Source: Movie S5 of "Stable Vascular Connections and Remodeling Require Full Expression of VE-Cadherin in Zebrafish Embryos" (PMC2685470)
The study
VE-cadherin is an endothelial-specific adhesion protein at cell-cell junctions. The authors inject zebrafish embryos at the 1- to 4-cell stage with different doses of splice-blocking morpholinos against VE-cadherin and examine the development of the vascular system.

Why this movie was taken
It shows the heart and head region of a living embryo given a high morpholino dose (16 ng in the text), for comparison with similar movies of control and low-dose embryos. The embryo is at 30 hours postfertilization, in lateral view with anterior to the left, anaesthetised and mounted in methylcellulose. It is a single-panel transmitted-light video from a stereomicroscope with a colour video camera. There is no fluorescent marker; heart and blood cells can be judged only by their movement and contrast. The file has 250 frames; frame interval, playback speed and scale are not given, and no clock is printed.

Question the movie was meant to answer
At this stage and morpholino dose, what is the state of the heart beat and of blood movement in the head and the visible part of the trunk?

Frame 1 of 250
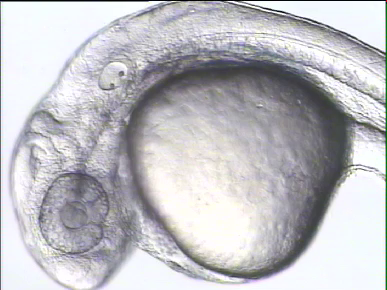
The embryo's first circulation is the system here. At about 30 hours, a zebrafish heart is a simple tube of contractile myocardium lined by endocardium, lying between the head and the front of the yolk. In normal embryos of this age it beats rhythmically and drives primitive red cells through the aortic arches into the head vessels and dorsal aorta. Blood returns through the cardinal veins and across the yolk to the inflow end. VE-cadherin joins the endothelial cells lining these vessels, and the endocardium as well. Its knockdown therefore tests whether the heart can still contract and whether the vessels form a connected, open circuit; a beating heart with no moving blood would separate those two functions.

Overall patterning has proceeded despite the high dose: the eye has a lens and an open choroid fissure, the ear vesicle holds two otoliths, the brain has folded around its ventricles, and the notochord runs along the trunk. The tissue between head and yolk, where the heart should lie, is thin and shows no grossly swollen pericardium or obvious pool of blood. The heart tube is hard to outline without its motion. One still image cannot reveal beating or flow, so both remain open.

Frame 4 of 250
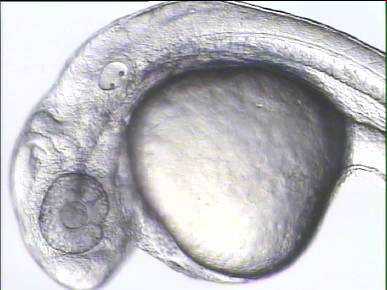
The heart is probably contracting. In the narrow tissue between the back of the eye and the yolk, where the heart tube should lie, a pale, lumen-like space and the darker edge on its head side change shape over these few frames, and the edge ends up more sharply defined. The lens, eye rim, otoliths and yolk margin hold still, so the movement is local and not a drift of the whole embryo.

The likely source is myocardium shortening around the tube and pulling on the neighbouring tissue. If so, the cardiac muscle remains excitable despite the high morpholino dose, as might be expected if knockdown mainly affects endothelial junctions. One small displacement is not yet a rhythm; a return and repeat would establish a beat.

No stream of blood cells is recognisable in the head, over the yolk or along the trunk, but so few frames cannot rule out flow.

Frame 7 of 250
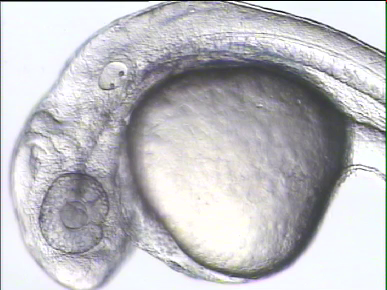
The heart tube begins a stroke at its inflow end, which strengthens the case for a working beat. Near the cleft where the head meets the front of the yolk, the tissue stays nearly still until frame 6, then shifts abruptly by frame 7. At 30 hours this is where the venous, inflow end of the tube should lie. Higher up behind the eye, the pale space narrows and greys, and a faint boundary becomes easier to follow along the strip. The eye, lens and ear stay in place, so the movement belongs to the tube.

A sudden start from rest fits myocardium activated at the inflow end, where the zebrafish pacemaker is known to lie. The pale space shrinks as the inflow end moves, so it may be fluid beside the tube or a lumen changing shape; the contrast cannot tell which. A repeated cycle is still needed to establish rhythm.

No blood cells can be seen moving through the head, across the yolk or along the trunk, so this wall movement is not yet matched by any sign of circulation.

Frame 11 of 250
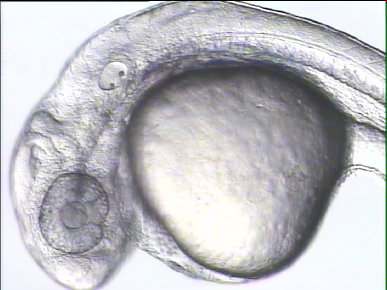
The heart's stroke runs its course at the inflow end and passes up the tube. Near the head-yolk cleft, the tissue moves strongly from frame 7 to frame 10 and has nearly settled by frame 11. The middle of the tube, behind the lower eye, is most active a few frames later, from about frame 9 onward. Behind the upper eye, the pale space is at its narrowest and greyest near frames 8 to 9 and only starts to clear by frame 11. The eye holds still, while the front edge of the yolk shifts very slightly with the stroke.

Inflow first and the middle next fits a contraction wave travelling toward the outflow end, as is known for the heart tube at this age, and implies electrical coupling between the muscle cells. The tube has not yet returned to its starting form, so the cycle is incomplete.

Blood cells show no recognisable movement in the head, across the yolk or along the trunk. The heart may therefore be beating without effective circulation, but these few frames cannot tell a blocked or unconnected circuit from flow too sparse to see.

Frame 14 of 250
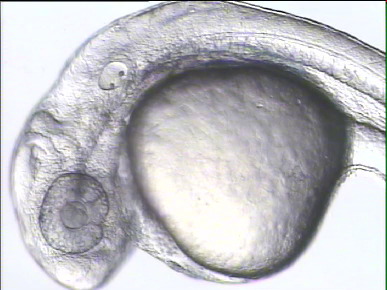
The heart's wave has left the inflow end and is passing through the middle and upper tube, which completes the first full cycle. Near the head-yolk cleft the tissue is almost at rest again. Behind the eye, however, the wall keeps changing shape through frame 13, and the pale space widens and brightens. By frame 14 the tube looks much as it did in frame 1, about 13 frames earlier.

A still inflow end beside a moving upper tube fits the first part relaxing and refilling while the later part contracts, the sequence that should push fluid toward the outflow. Widening of the pale space at this moment would also fit fluid around the tube spreading as the tube empties, but that is a guess. One return supports a beat; its regularity needs further cycles.

No blood cells visibly advance through the head, over the yolk or along the trunk, even as the wave reaches the upper tube, when ejection would be expected.

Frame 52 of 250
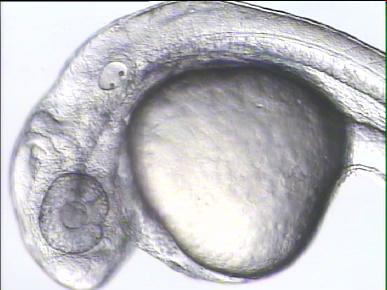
The heart is now beating repeatedly and regularly: three more inflow strokes follow at intervals of about 12.5 to 13 frames. In each, the tissue near the head-yolk cleft jumps first while the pale space behind the eye narrows and the dark edge beside it shows more clearly. The movement then climbs the tube and the pale space reopens, before the inflow end rests for about half the cycle. The eye holds still, but the front edge of the yolk is nudged slightly at every stroke. Such an ordered sequence implies working pacemaker activity and conduction, although the rate cannot be calculated without a frame interval.

Blood cells still show no recognisable advance in the head, over the yolk or along the visible trunk, even while the wall moves. The beat therefore appears uncoupled from visible circulation. A vascular circuit that is not open or connected is a plausible cause. Poor pumping is another: in a different VE-cadherin knockdown study, vessels sprouted normally, but endocardium separated from myocardium and most splice-morpholino embryos failed to start circulation (PMC2808391). No growing pericardial swelling or blood pool has developed.

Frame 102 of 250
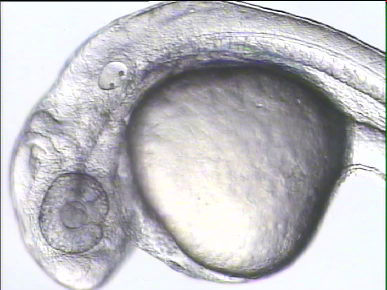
The heart keeps its beat without establishing any visible circulation. The tube behind the eye still cycles over about a dozen frames: its head-side edge sharpens quickly beside a narrowed pale space, then softens more gradually as the space reopens. The cycle length and wall movement resemble those seen earlier, so pacemaking and contraction show no obvious decline, though small changes in stroke or rate could be missed.

No blood cells recognisably advance in the head, over the yolk or along the visible trunk, making a mere pause in flow less likely. Cell-free plasma could still move unseen, and red cells might remain at their site of origin farther back, outside the view. An unconnected or closed vascular circuit remains the favoured guess.

The pericardial region has not swollen and the head looks unchanged. From other work, zebrafish embryos this small can live without circulation because oxygen reaches their tissues by diffusion, which probably lets this heart go on beating.

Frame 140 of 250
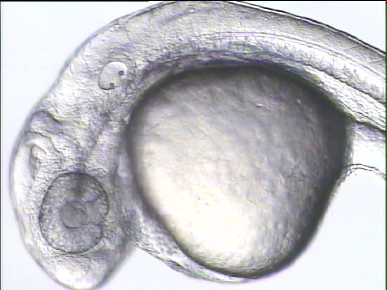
The heart is still beating at a steady state, with no visible circulation to show for it. Behind the eye, the tube's wall goes through the familiar sequence in roughly a dozen frames, led each time by a stroke near the head-yolk cleft: the head-side edge sharpens, then fades, and the pale space recovers. Cycle length and wall excursion are unchanged, so pacemaker and myocardium show no fatigue.

Blood cells do not advance through the head, over the yolk or along the trunk. Whether any rock inside the tube is undecided. The inflow end does move strongly with each beat, but contracting wall and trapped cells carried to and fro with it would look alike without a label. Almost all of the movement in the heart repeats identically from beat to beat, as wall would; cells streaming through should change from one beat to the next. That fits a heart receiving few cells as well as one with a blocked outflow.

The head and pericardial region show no new swelling or pooled blood.

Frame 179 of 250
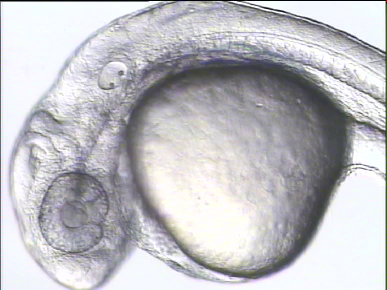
The heart goes on beating in the same state, still without visible circulation. Behind the eye, the tube's wall again shifts and recovers over roughly a dozen frames, with the faint boundary farther along the strip appearing while the pale, lumen-like space changes outline. Its excursion is similar to before, so pacemaker and myocardium show no obvious decline, although these frames cannot show whether each stroke moves fluid forward.

Blood cells show no recognisable advance through the head, across the yolk or along the visible trunk. A stable beat makes cardiac arrest an unlikely cause, but does not by itself separate a closed or unconnected circuit from weak pumping or too few visible cells.

The pericardial region remains unswollen. In other zebrafish with failed circulation, pericardial oedema often builds up over many hours, so its absence in this short recording does not argue against a circulatory block.

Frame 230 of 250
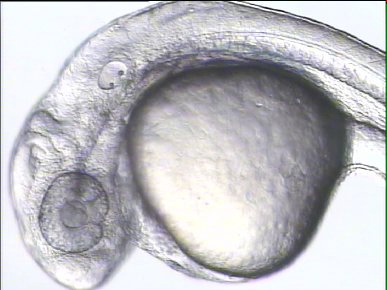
The heart is still beating near the end of the recording, and blood remains without visible movement. Behind the eye, the tube's wall goes through another cycle in about 13 frames: a boundary along the eye-facing side becomes distinct, then fades as the pale, lumen-like space recovers. The cycle is about as long as earlier ones, so pacemaking and contraction look sustained, though the beat's true rate and pumping force remain unmeasured.

Blood cells neither advance nor rock recognisably in the head, over the yolk or along the visible trunk. Across so many beats, a brief interruption of flow is an unlikely explanation. The defect probably lies in turning contraction into circulation, perhaps because endothelial tubes lacking enough VE-cadherin fail to connect or open. This view shows no endothelium directly, so weak pumping or few circulating cells remain possible. The earlier suggestion of a lost venous supply is likewise unproven.

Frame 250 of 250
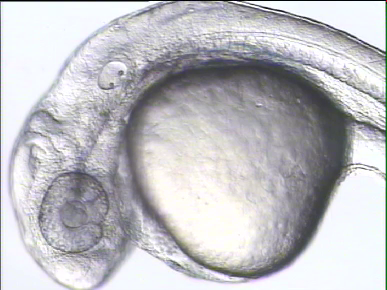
The heart is still beating as the recording ends, and no circulation has become visible. Two more strokes start near the head-yolk cleft, about 12.5 frames apart, and each climbs the tube behind the eye. The last frame catches the tube late in a beat, with the inflow end settled and the pale space behind the eye reopening. Pacemaker activity and myocardial contraction have therefore lasted throughout the movie without slowing or weakening.

Blood cells show no recognisable advance in the head, over the yolk or along the visible trunk, and neither growing pericardial swelling nor pooled blood has appeared. At this dose and stage, then, contraction persists but does not produce visible blood flow.

Endothelial tubes short of VE-cadherin may fail to join or open. Weak pumping, for instance from a poorly attached endocardium, too few circulating cells or delayed development could look the same; vessels and endocardium labelled and filled with tracer would help separate these.

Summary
In a zebrafish embryo of about 30 hours, a myocardial tube lined by endocardium normally drives red cells through a closed endothelial circuit. VE-cadherin helps join the endothelial cells of that circuit. In this high-dose embryo the heart beats regularly from start to end: 20 beats in 250 frames, about one per 12.5 frames, with no loss of size or pace. Each beat begins abruptly near the head-yolk cleft, where the inflow end should lie (first at frames 6–10), and passes through the middle and upper tube behind the eye over the following frames. By frame 14 the first full cycle is complete. The inflow end then rests for about half of each cycle, and the front edge of the yolk is nudged slightly at every stroke. Pacemaking, conduction and contraction therefore persist; true rate and stroke force cannot be given without a frame interval.

Blood cells never recognisably advance in the head, over the yolk or along the visible trunk. The space between the front of the yolk and the body surface stays the same depth throughout. Near the cleft it is roughly one and a half times as deep as in the control, so slight pericardial widening, or a difference in stage or mounting, is possible.

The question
The heart beats, and blood does not visibly circulate in the head or visible trunk. Both halves are well supported. In the matching control movie, moving cells stand out in the head vessels, over the yolk and along the trunk, and fewer but clear moving cells appear in the low-dose embryo; the same comparison finds none here outside the beating heart. The control and low-dose hearts cycle in about 14.8 and 14.1 frames, so this heart is no slower if the frame rates match. A few slow cells or cell-free plasma could still escape notice. The movie cannot establish the cause. Failed endothelial connection or lumen opening is plausible, but the movie shows no endothelium. Another VE-cadherin knockdown study found normal vessel sprouting, with endocardium separated from myocardium and 88% of splice-morpholino embryos failing to start circulation (PMC2808391), so ineffective pumping is a serious alternative.

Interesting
First, contraction remains ordered from inflow toward outflow although nothing is visibly pumped. The conduction sequence is fairly secure; whether each stroke moves fluid is unknown. Tracer injected near the inflow end, with labelled endocardium, would show whether the failure lies inside the heart or in the vessels.

Second, the inflow end shows strong movement locked to the beat, which could be wall alone or wall with trapped blood cells rocking in it. Confidence is low at this contrast. The companion trunk movie of a severe morphant is described as showing blood cells held in trunk vessels, so cells may be present but not returning. A *gata1* reporter would locate them.

Third, the eye lacks obvious dark pigment, but so do the eyes of the control and low-dose embryos. Pigment-blocking treatment or the strain is therefore likelier than a delay caused by the morpholino. Granular tissue along the front of the yolk also has a counterpart in the control, which favours hatching gland over pooled blood; a hatching-gland marker and haemoglobin staining would settle it.

